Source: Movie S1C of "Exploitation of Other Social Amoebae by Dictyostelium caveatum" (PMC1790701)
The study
The authors use live-cell microscopy and mixing experiments to examine how D. caveatum interacts with other social amoebae, including D. discoideum. Earlier work had reported that D. caveatum feeds on amoebae of other species.

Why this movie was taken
It belongs to a set of films of single living cells at high magnification. Other films in the set show D. caveatum together with another species; in this one the dish contains D. caveatum only. The cells had been grown on lawns of Klebsiella pneumoniae bacteria, washed, and placed in SorC buffer (a phosphate buffer with calcium, without food) in a glass-bottom Petri dish. There is one grey panel, apparently phase contrast; the caption mentions no fluorescent label. The methods give a 40x objective and an image every 5 to 10 s; the printed clock, read as hours:minutes:seconds, runs from 00:00:00 to 00:46:08 over 347 frames, about 8 s apart. No scale bar is visible in the frames supplied. The paper does not identify the small bright or dark objects in the background.

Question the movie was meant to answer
How do D. caveatum amoebae behave when they meet other cells of their own species?

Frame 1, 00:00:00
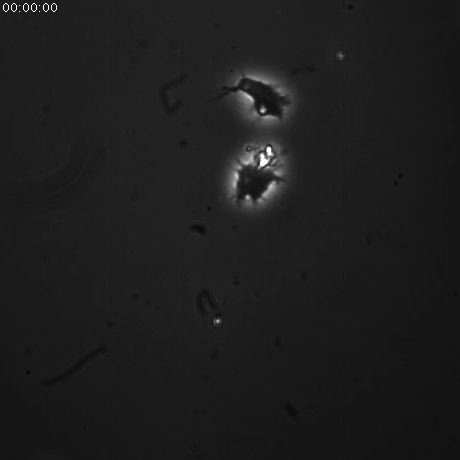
Two *Dictyostelium caveatum* amoebae share the glass, each a single motile phagocyte that in nature engulfs bacteria and, by earlier reports, other species' amoebae. In the well-studied relative *D. discoideum*, actin polymerising under the membrane pushes out pseudopods and thin filopodia, myosin II contracts the rear, and surface receptors that bind a particle trigger a phagocytic cup. If *D. caveatum* works similarly, every contact poses a choice: crawl on, adhere, or start to eat. These washed cells are in buffer without food, so the film asks whether a predator of amoebae attacks its own kind.

For now the two cells are separate, with a gap of roughly a cell width between their bodies. The upper one is stretched out, with a branched, thin process at one end, probably either an exploring extension or a retraction fibre; a still cannot say which end leads. The clear, round body near its other end may be a contractile vacuole, which expels water in dilute buffer. The lower cell is more compact and bristles with filopodium-like spikes all round, suggesting it is probing without a settled direction. Highly refractile bodies lie against its edge facing the neighbour; whether they are debris, attached material or part of the cell is unclear.

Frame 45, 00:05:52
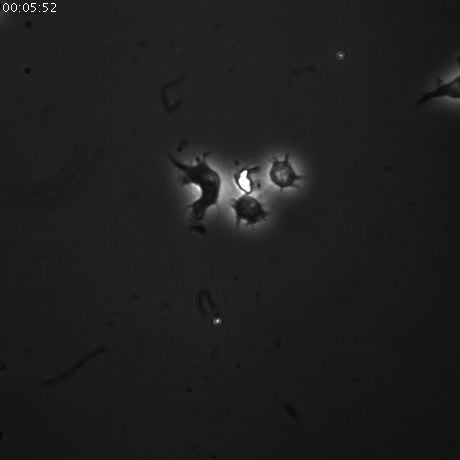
The lower amoeba most likely divides, and its roaming neighbour comes close twice without eating it. The compact cell lengthens by about 00:02:56; its waist then pinches in, visible as a notch on the side away from the refractile material, and by 00:03:52 it is two rounded bodies, which end as separate, smaller, spiky cells. Elongation, a narrowing waist and two similar small products favour cytokinesis over two overlapping cells parting, although nuclei are not resolved and the refractile material hides one side of the waist. In *D. discoideum*, a myosin II ring narrows the furrow while the daughters pull apart by traction on the substrate [PMC3343096]; the same probably applies here. The earlier "probing" posture was therefore probably preparation for division.

The neighbour extends toward the pair and reaches the refractile material by 00:02:00, withdraws, then returns to lie against the daughters at 00:04:56 before moving past them. No phagocytic cup or loss of a cell is seen, so proximity alone did not trigger feeding. Whether its return was attraction or chance is open. The refractile material stays between the separating daughters, suggesting it is external.

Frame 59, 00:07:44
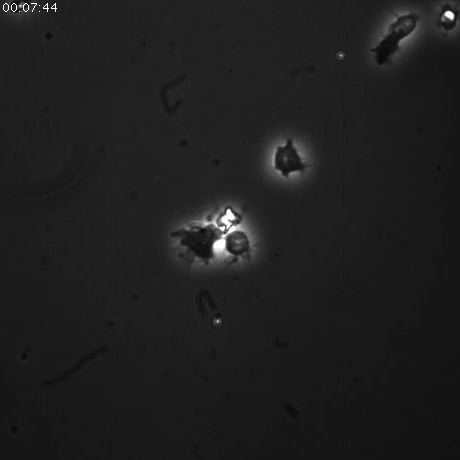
The roaming amoeba turns back and makes close contact with one presumed daughter, again without eating it. Its leading side branches toward the refractile material at 00:06:32, and the cell then stretches until its front reaches the lower daughter at 00:07:04, its rear still held behind as a long tail. By 00:07:28 that tail has been pulled in and the body is compact against the daughter. In *D. discoideum* this sequence reflects actin-driven extension followed by myosin II contraction of an adherent rear, probably the case here too.

At 00:07:44 the roamer spreads away from the daughter, which remains round, spiky and intact. No phagocytic cup is resolved, though the bright phase halo between them hides the exact contact.

The refractile material shifts along with the daughter and roamer, so it is probably external but stuck to one or both. The other daughter barely moves, perhaps not yet repolarised after division. Two more cells enter at the far edge.

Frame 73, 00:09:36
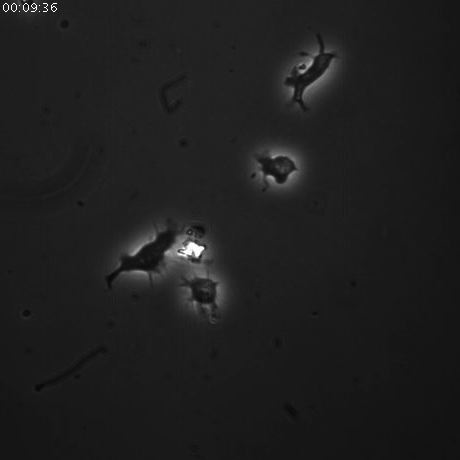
The roamer and the daughter it touched separate with both intact, so this contact too ends without cannibalism. The refractile material travels with the roamer's edge at 00:08:00, stretches out from it by 00:08:24, and lies free between the two cells by 00:08:56. That strengthens the case that it is external and was only transiently attached. The roamer then rounds up, spiky, before drawing out in two opposite directions, probably competing actin-driven fronts, one of them reaching back toward the material.

The lower daughter has begun crawling, and by 00:09:20 it is on the hairpin-shaped object, perhaps a bacterial filament, which by 00:09:36 is largely hidden beneath or within it. Uptake is possible but unproven. The other daughter grows protrusions on one side but moves little, so it may be repolarising.

Of the two newcomers, the rounded one leaves view. The other branches repeatedly as it approaches and drags along a small particle it met at 00:08:24, showing adhesion, but no closed cup is resolved.

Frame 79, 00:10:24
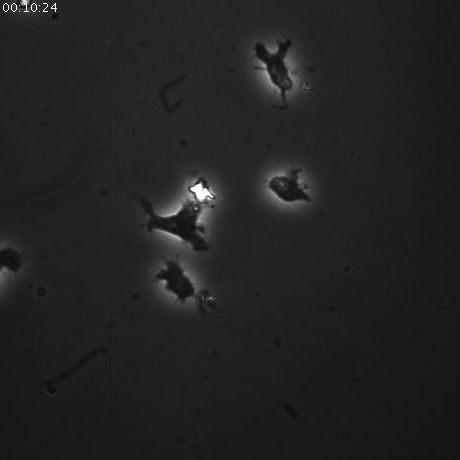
The amoebae keep remodelling their fronts and handling objects, but ingest neither one another nor, as far as can be seen, the larger items. The roamer reaches the refractile material by 00:09:44 and shoves it ahead of the cell, then draws in its long rear by 00:10:08 and spreads into three arms. One arm still holds the material, showing adhesion and pushing without a resolved cup. Competing actin-rich fronts probably explain the branching. A fine process briefly points toward the lower daughter, but their bodies stay apart.

The daughter crawls off the hairpin, which has stayed exactly where it was, so it was crossed rather than taken up. The bright granule that sat at its free end did move: from 00:09:44 the cell's rear edge draws it up to the bend of the hairpin. Small loose particles can thus be pulled along by adhesion, while the hairpin appears fixed to the glass.

The newcomer pulls in its tail and turns, raising two new pseudopods. Its particle is left free beside it, so that binding was reversible. The other daughter now swaps its protrusive side and shifts position, evidence of unsettled repolarisation. Another cell enters at the edge.

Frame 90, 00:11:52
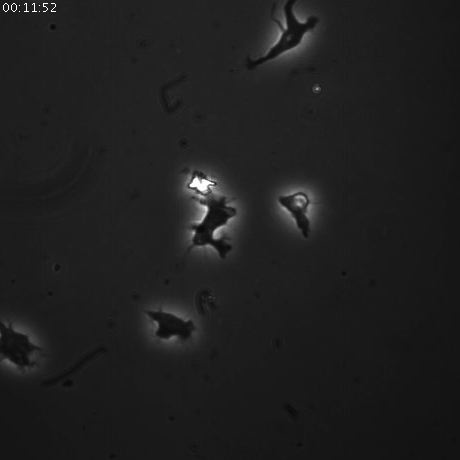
The roamer and the lower daughter meet again, and both come away intact, so this encounter also ends without cannibalism. The roamer lets go of the refractile material by 00:10:40 and stretches in opposite directions. At 00:10:56 the daughter extends a process that touches, or nearly touches, its side. By 00:11:12 the roamer has pulled in its long arm, probably by myosin II contraction. At 00:11:20 it reaches toward the daughter, but the daughter crawls away and the roamer withdraws, re-forming fronts beside the refractile material by 00:11:52. No cup closes around either cell.

The daughter has also left the hairpin and the granule it had pulled onto it; both now stay put, so its grip on the granule was reversible and did not lead to ingestion.

The other daughter keeps changing its protrusions, still without settled polarity. By 00:11:52 it carries a large clear rounded compartment at one end, perhaps a contractile vacuole, macropinosome or bleb; no captured object is visible within. The newcomer elongates away from its abandoned particle, and a spiky cell enters at the opposite edge.

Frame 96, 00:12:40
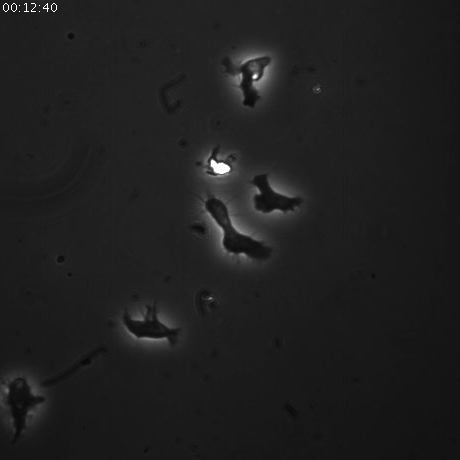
The roamer and its former neighbour, the other daughter, come close but pass without joining. The daughter finally settles on a direction, raising branched pseudopods toward the roamer from 00:12:08 to 00:12:24, while the roamer sends a broad front away from it and from the refractile material, which is left behind. By 00:12:40 the roamer's rear is a narrow-necked, spiky lobe, probably still being drawn in by myosin II contraction. The dark body exposed beside it has lain at the same spot on the glass since the film began, so the roamer merely crawled over it and shed no cytoplasm there.

The lower daughter reaches back to the hairpin around 00:12:08, then withdraws by 00:12:32 without taking it or the granule.

Clear compartments come and go within tens of seconds in several cells, including the daughter noted earlier, with no captured object resolved. This dynamism fits contractile vacuoles or macropinocytic cups better than digestion of prey. The upper newcomer shows one with a bright spot as it retracts its tail and turns; that spot could be cargo or lensing by a rounded compartment.

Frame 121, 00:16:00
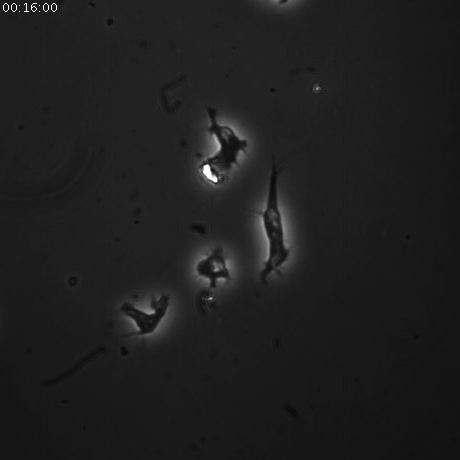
The other daughter and the roamer meet again, and both leave intact, so this contact too fails to start feeding. At 00:14:24 a thin process from the daughter reaches, or nearly reaches, the roamer's side. It is withdrawn within about 16 s, and by 00:14:56 the daughter is compact and moving away. Since it lies opposite her direction of travel, it may be a trailing tail drawn in by myosin II rather than a probe. Earlier, at 00:13:12, the newcomer and this daughter also extend almost tip to tip, then part.

The roamer rounds up, branches, and by 00:16:00 is one long, narrow cell, as if competing fronts have resolved onto a single axis. The newcomer reaches the refractile material by about 00:15:12 and turns it by 00:16:00, so this object draws adhesion from a second cell, still with no resolved cup. The daughter now puts a foot on the hairpin, whose granule is still in place.

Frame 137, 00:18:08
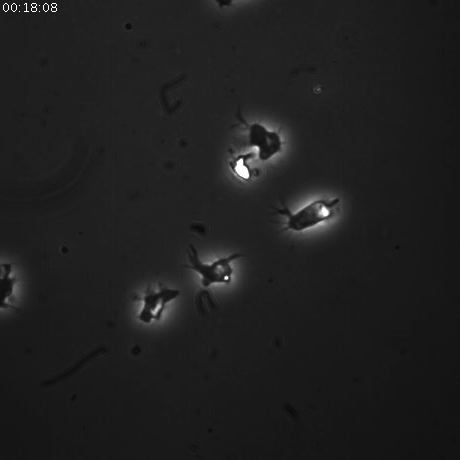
No amoeba clearly contacts another here; their adhesive and phagocytic machinery is instead engaged with objects. The newcomer drapes over the refractile material by 00:16:40 and largely overlaps it at 00:17:04, probably an attempt at uptake. By 00:17:28 the material is outside again, joined to the cell by fine strands, and it is towed along. Adhesion holds, but engulfment is not completed, perhaps because the object is too large or too stiff.

The daughter crosses the hairpin's end and carries off its granule, leaving the hairpin bare. An arm reaches the granule at 00:16:56, and from 00:17:12 the granule travels with the cell, sometimes within its outline but protruding clearly outside it at 00:17:36 and 00:17:52. It is therefore held mostly, perhaps entirely, on the outer surface; closed uptake is not shown.

The roamer's elongated form collapses within 24 s into several arms, so its single axis was transient. It probes toward the daughter, then withdraws, ending compact with spiky processes at one end, probably retraction fibres.

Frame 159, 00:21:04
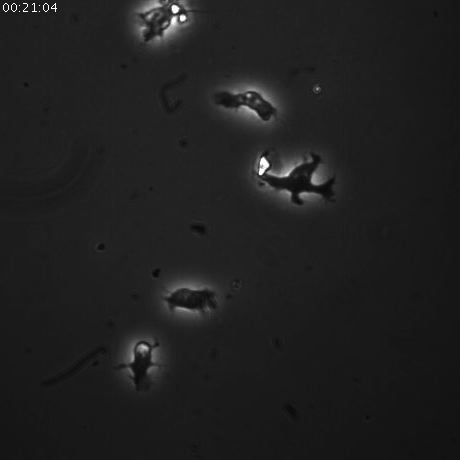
Two more pairs of amoebae meet and part intact, so contact still does not lead to cannibalism. The cell at the hairpin-shaped object abuts its lower neighbour, which tracking suggests is its sister from the early division, at 00:18:40, but both are free by 00:19:04. The newcomer lets go of the refractile material, and by 00:19:36 its thin process meets an arm of the roamer. They stay close until 00:20:32, when the process is slimmer; by 00:21:04 the newcomer has crawled away, probably after myosin II drew in its rear. No cup closes around either partner.

The roamer then reaches the refractile material again and pulls it toward itself, so binding to this object is shared by several cells and is repeatable.

The hairpin cell drops the granule beside itself by about 00:18:40, and it stays there, so it had been carried and not digested. The cell then lies over the hairpin again, hiding most of it by 00:20:32, which is overlap: the hairpin has not shifted. A large clear compartment in this cell at 00:20:08 is gone 24 s later, favouring fluid handling over prey digestion.

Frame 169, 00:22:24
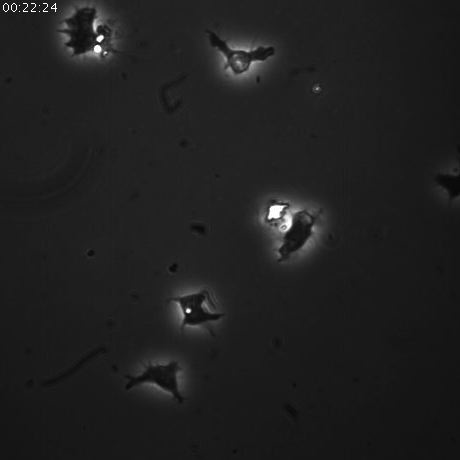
One amoeba picks up a small particle again, by uptake or by surface carriage, while no cell attacks another. The hairpin cell extends a process to the granule it had dropped earlier, which is at the tip by 00:21:28 and has moved back along the process by 00:21:36. From 00:22:00 it lies within the cell's outline, and at 00:22:24 well inside the body, with nothing left outside. An actin-driven cup would explain this. Rearward transport on the outer membrane is at least as likely, since this cell carried the same granule that way before, and phase contrast cannot tell above from within.

The cell below it briefly raises a fine, filopodium-like process that nearly reaches this neighbour, then loses it by 00:21:44.

The roamer, holding the refractile material, overlaps it, sends arms past it and tows it, yet ends with it still outside, again suggesting a limit of size or stiffness. A cell at the top edge also drags bright bodies along.

The newcomer rounds up brightly, then spreads into two pseudopods as the glare fades around a round compartment, supporting lensing by a thickened cell rather than cargo.

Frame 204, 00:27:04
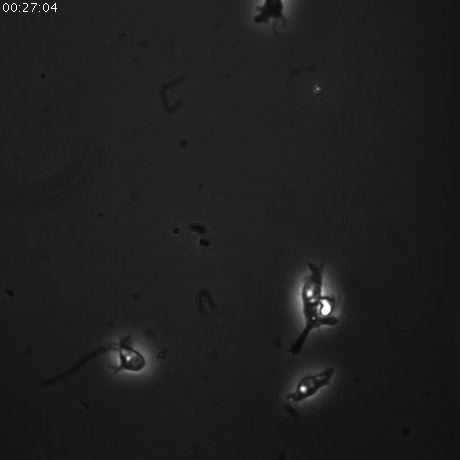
Three more encounters pass without cannibalism. The roamer, still holding the refractile material, meets the cell at the hairpin-shaped object at 00:23:12, then draws away by 00:24:00 while its rear stays tethered to the material. The hairpin cell and its lower neighbour, probably its sister, then join end to end from about 00:23:52. By 00:24:16 their bodies have parted, leaving one fine strand, probably a retraction fibre formed as adherent membrane is pulled out; it is still visible at 00:24:48 and gone by 00:24:56. The lower cell next reaches toward the roamer at 00:26:16, yet both are separate and intact at 00:27:04. Adhesion between cells therefore seems brief, and no phagocytic cup is resolved.

The granule's apparent uptake is undone: it reaches the hairpin cell's margin at 00:22:40 and lies free by 00:23:04. The cell recaptures it at about 00:24:56, tows it at its tip away from the hairpin until 00:26:48, and leaves it behind by 00:26:56. Repeated adhesion and release on the surface fits best, although brief uptake and expulsion is possible. Bright spots in three rounded or thickened cells at the end may be lensing.

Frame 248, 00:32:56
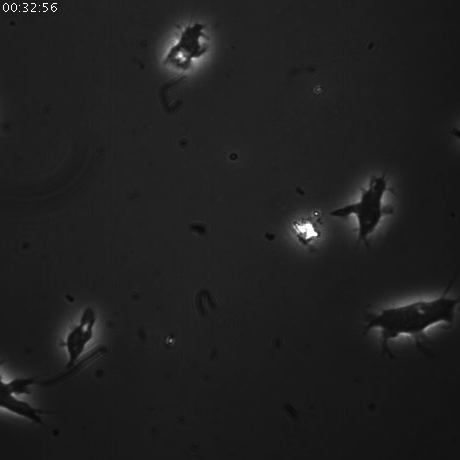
Two unusually large amoebae enter and meet smaller cells, and again nobody is eaten, so a size advantage is not enough to trigger feeding on their own kind. At 00:30:00 one lies against both the carrier, as the roamer that had held the refractile material can now be called, and the lower cell, while the other overlaps the small cell near the long filament. By 00:30:56 all the partners are apart and intact, with no cup closing; the lower cell later reaches the edge of view. The large cell and the carrier meet a second time at 00:32:08, joined by short processes, and part by 00:32:32. The large cells may be multinucleate, close to division, or simply spread flatter; two of their partners also look small because they are probably the daughters of the early division.

The carrier tows the refractile material until 00:28:00 and has released it by 00:29:04. It sends a thin process back at 00:30:56, then withdraws, so adhesion can be renewed without engulfment.

The filament cell, which came from the hairpin, rounds up at 00:28:00 but re-elongates as one cell, so this was not division. The granule it dropped stays outside.

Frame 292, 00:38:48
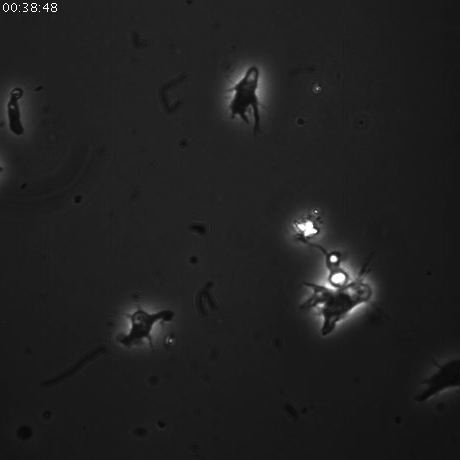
The carrier meets one of the large cells repeatedly, ending pressed against it, and is still not eaten. They touch from about 00:34:24 to 00:34:40 and part, then come nearly tip to tip at 00:37:52. From 00:38:16 the large cell's front runs into the carrier, which is already thickening. By 00:38:24 the carrier has drawn in most of its arms and become two rounded, bright lobes, with the large cell spreading beside it. At 00:38:48 the lobes look like two beads, one against the large cell and the other linked by a thin process to the refractile material. The beads are the carrier itself. Its rounding may be a contact response, with cortical contraction drawing in its fronts, or a sign that it is being squeezed. The large cell's arms spread on either side of the contact, which could be the start of an embrace, but no closed cup is resolved.

Earlier, at 00:34:56, the carrier reaches back to the material, then lets go and crawls off.

The filament cell joins an arm of the other large cell at about 00:34:24, parts intact by 00:35:04, and later crawls off the filament, which remains outside, as does the granule. A small, smooth, two-lobed body enters at the edge near 00:34:48; it keeps changing shape without spikes and may be a small cell or cell fragment.

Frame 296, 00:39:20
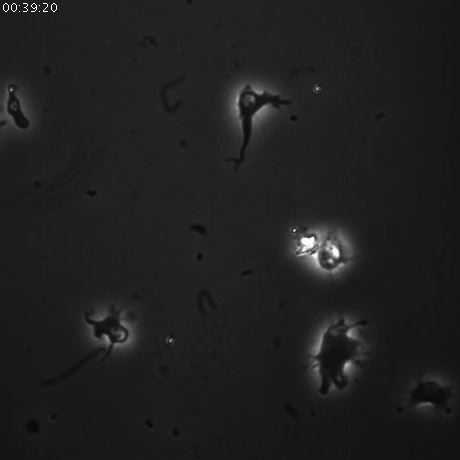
The carrier pulls free of the large cell; neither is consumed. By 00:38:56 its two bright lobes have become compartments in a narrow body stretched toward the refractile material, and by 00:39:04 this broadens while a bright gap opens at its border with the large cell. At 00:39:12 only fine strands, probably retraction fibres, bridge the widening gap; at 00:39:20 the carrier is rounded against the refractile material and the large cell is crawling off. Each cell's own traction and cortical contraction probably broke the adhesion, the carrier pulling on the material as an anchor.

Partial engulfment followed by release cannot be excluded, because the large cell's processes overlapped the contact. A bright sphere does appear at the large cell's margin at 00:38:56 and 00:39:04, but it is no longer a sphere by 00:39:12. Such a brief spot fits a fluid compartment or lensing better than a retained bite of the carrier.

Meanwhile the filament cell sends a thin process back to the filament's end.

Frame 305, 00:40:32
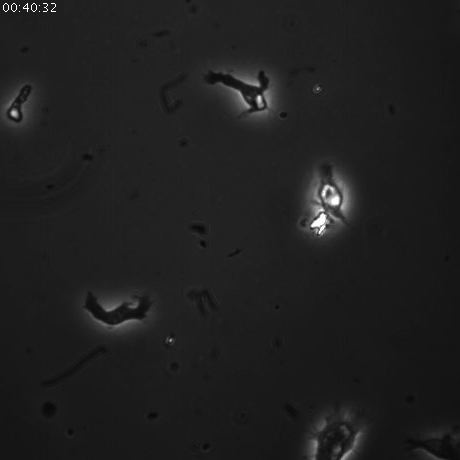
The carrier freed from the large cell recovers full motility, which shows that the contact did not visibly damage it. It rounds up against the refractile material, then by 00:39:44 spreads into opposing fronts, probably through renewed actin polymerisation. From 00:40:00 it crawls off with the material in tow, still outside the cell. A fine fibre pointing toward the departed large cell at 00:39:44 is gone by 00:40:00, probably a last retraction fibre. Spread out, the carrier looks about as large as its ordinary neighbours, so its small size a minute earlier probably reflected rounding. No large piece seems to have been bitten off, although a small loss would not be resolved.

The large cell does not pursue it. It draws in its trailing process and crawls partly out of view at the edge, leaving spiky processes at its rear.

The filament cell withdraws its thin process, loses its clear compartment within 24 s, and ends crescent-shaped with two competing fronts. The top cell pulls in its long tail by 00:40:00 and repolarises. No new cell-cell contact occurs.

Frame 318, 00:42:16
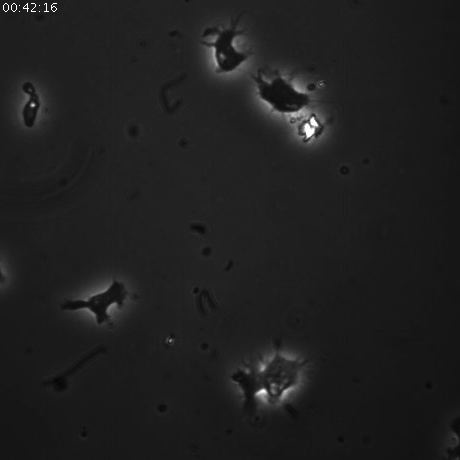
The carrier tows the refractile material toward the top cell, meets that cell briefly, and neither attacks the other. It thickens around the material from 00:40:48 to 00:41:04, which could be an attempt at engulfment. It then spreads spiky fronts away from the material, which trails at the rear until it lies outside again at 00:42:16. This again fits strong adhesion and traction without completed uptake. The bright body in the thick cell fades as the cell flattens by 00:41:44, which favours lensing over captured cargo.

At 00:42:00 the top cell and carrier lie nearly tip to tip; 16 s later their facing processes have shortened, probably by myosin II contraction, and no cup has formed.

The large cell at the edge turns back: its spiky side becomes a set of branching fronts by 00:40:48 and it crawls in again. By 00:42:16 it has a dark spread lobe beside a thicker body, probably one cell repolarising, though early division or an overlapping second cell is possible. The filament cell keeps remodelling competing arms.

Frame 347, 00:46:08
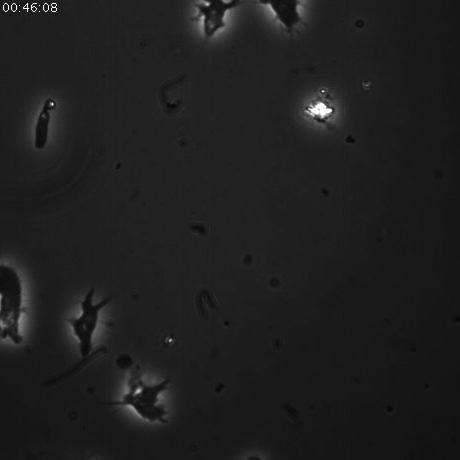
The amoebae keep meeting and parting intact, so the film ends with no visible cannibalism. The top cell and the carrier are nearly tip to tip again at 00:42:56 and by 00:43:12 make contact. As they crawl apart, the top cell's rear is drawn out into a long, thin tail that still reaches the carrier at 00:43:52, and they are free by 00:44:24. This is adhesion overcome by traction, with no cup. The carrier's tail reaches back to the refractile material at 00:44:48, then is withdrawn, probably by myosin II contraction; the material stays behind.

The large cell becomes one elongated body by 00:42:56 as it crawls out of view, favouring repolarisation over division. Another amoeba enters at the long filament, thickens over it by 00:44:48 and crawls off. The filament, now slightly more curved, is left outside. The filament cell returns to touch one end, without contacting the newcomer clearly.

The small, smooth, lobed body at the edge still changes shape without making spikes or crawling far; whether it is a small amoeba or a cell fragment is unclear.

Failure to feed on contact is consistent with self-recognition, but this film has no other species for comparison and cannot show the mechanism.

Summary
Each *D. caveatum* amoeba is a self-contained crawler and phagocyte. As in *D. discoideum*, actin probably drives its pseudopods and filopodia while myosin II pulls in its rear, and adhesion tethers it to glass, objects and neighbours. The film starts with two cells; one lengthens, pinches at the waist and probably divides by 00:05:52. Thereafter cells repeatedly branch, settle briefly on an axis and repolarise, as in the three-armed roamer at 00:10:24. They meet often, touching or nearly touching, then withdraw. Two large cells arrive by about 00:30:00, and their smaller partners also come away intact. At 00:38:16 one large cell runs into the roamer, by then called the carrier, which rounds into two bead-like lobes beside it, pulls free by 00:39:20 and later crawls normally. Several cells grip or tow the refractile material, yet it is outside at 00:46:08. The hairpin-shaped object never moves, and a loose granule is carried and dropped more than once. Adhesion and traction therefore work without clearly completed uptake. Clear compartments come and go, fitting fluid handling, although their identity is unproven.

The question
*D. caveatum* cells approach, touch or nearly touch, sometimes stay briefly attached, then separate; I see no cell eaten and no resolved phagocytic cup. Contacts at 00:07:44, 00:24:00, 00:30:00 and 00:43:28 end with all partners intact, the second after a thin strand is lost by 00:24:56. The hardest case, 00:38:16 to 00:39:20, ends with a living cell released, although overlap hides part of the contact and partial engulfment is possible. In a companion film (Movie S1B), *D. caveatum* surrounds a *D. discoideum* cell within about two minutes of contact; nothing like that happens here. The movie answers the behavioural question fairly clearly for these few cells over 46 minutes, but only partly overall: cells leave view, halos hide borders, and it cannot show self-recognition or its mechanism.

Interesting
1. The carrier turns into bead-like lobes while pressed against a large cell (00:38:24 to 00:38:48), then recovers. It may be contracting in response to contact, or be partly engulfed and released. Release of a living cell is fairly certain; the cause is not. Mixing cells carrying two different membrane labels, with an actin reporter and confocal imaging, would show whether a cup encloses it.

2. Amoebae bind and tow the refractile material for long periods without completing uptake (00:10:24, 00:21:04, 00:40:32). Size, stiffness, shape or a missing engulfment signal might stop phagocytosis; in *D. discoideum*, cups can stall at the neck of two-lobed yeast particles and release them [PMC3022777]. External towing is well supported; the reason is a guess. Beads of graded size, shape, stiffness and coating, with an actin reporter, would separate these factors.

3. Cell size varies widely. Two amoebae are larger than the others (from about 00:30:00), two are probably recent daughters, and a small, smooth, lobed body stays at the edge from about 00:37:44 to the end. The large cells may be multinucleate, ready to divide, flatter or grown large by feeding; the small body may be a cell or a fragment. The difference in spread area is clear, but volume is unproven. Nuclear staining, volume imaging and lineage tracking would distinguish these.

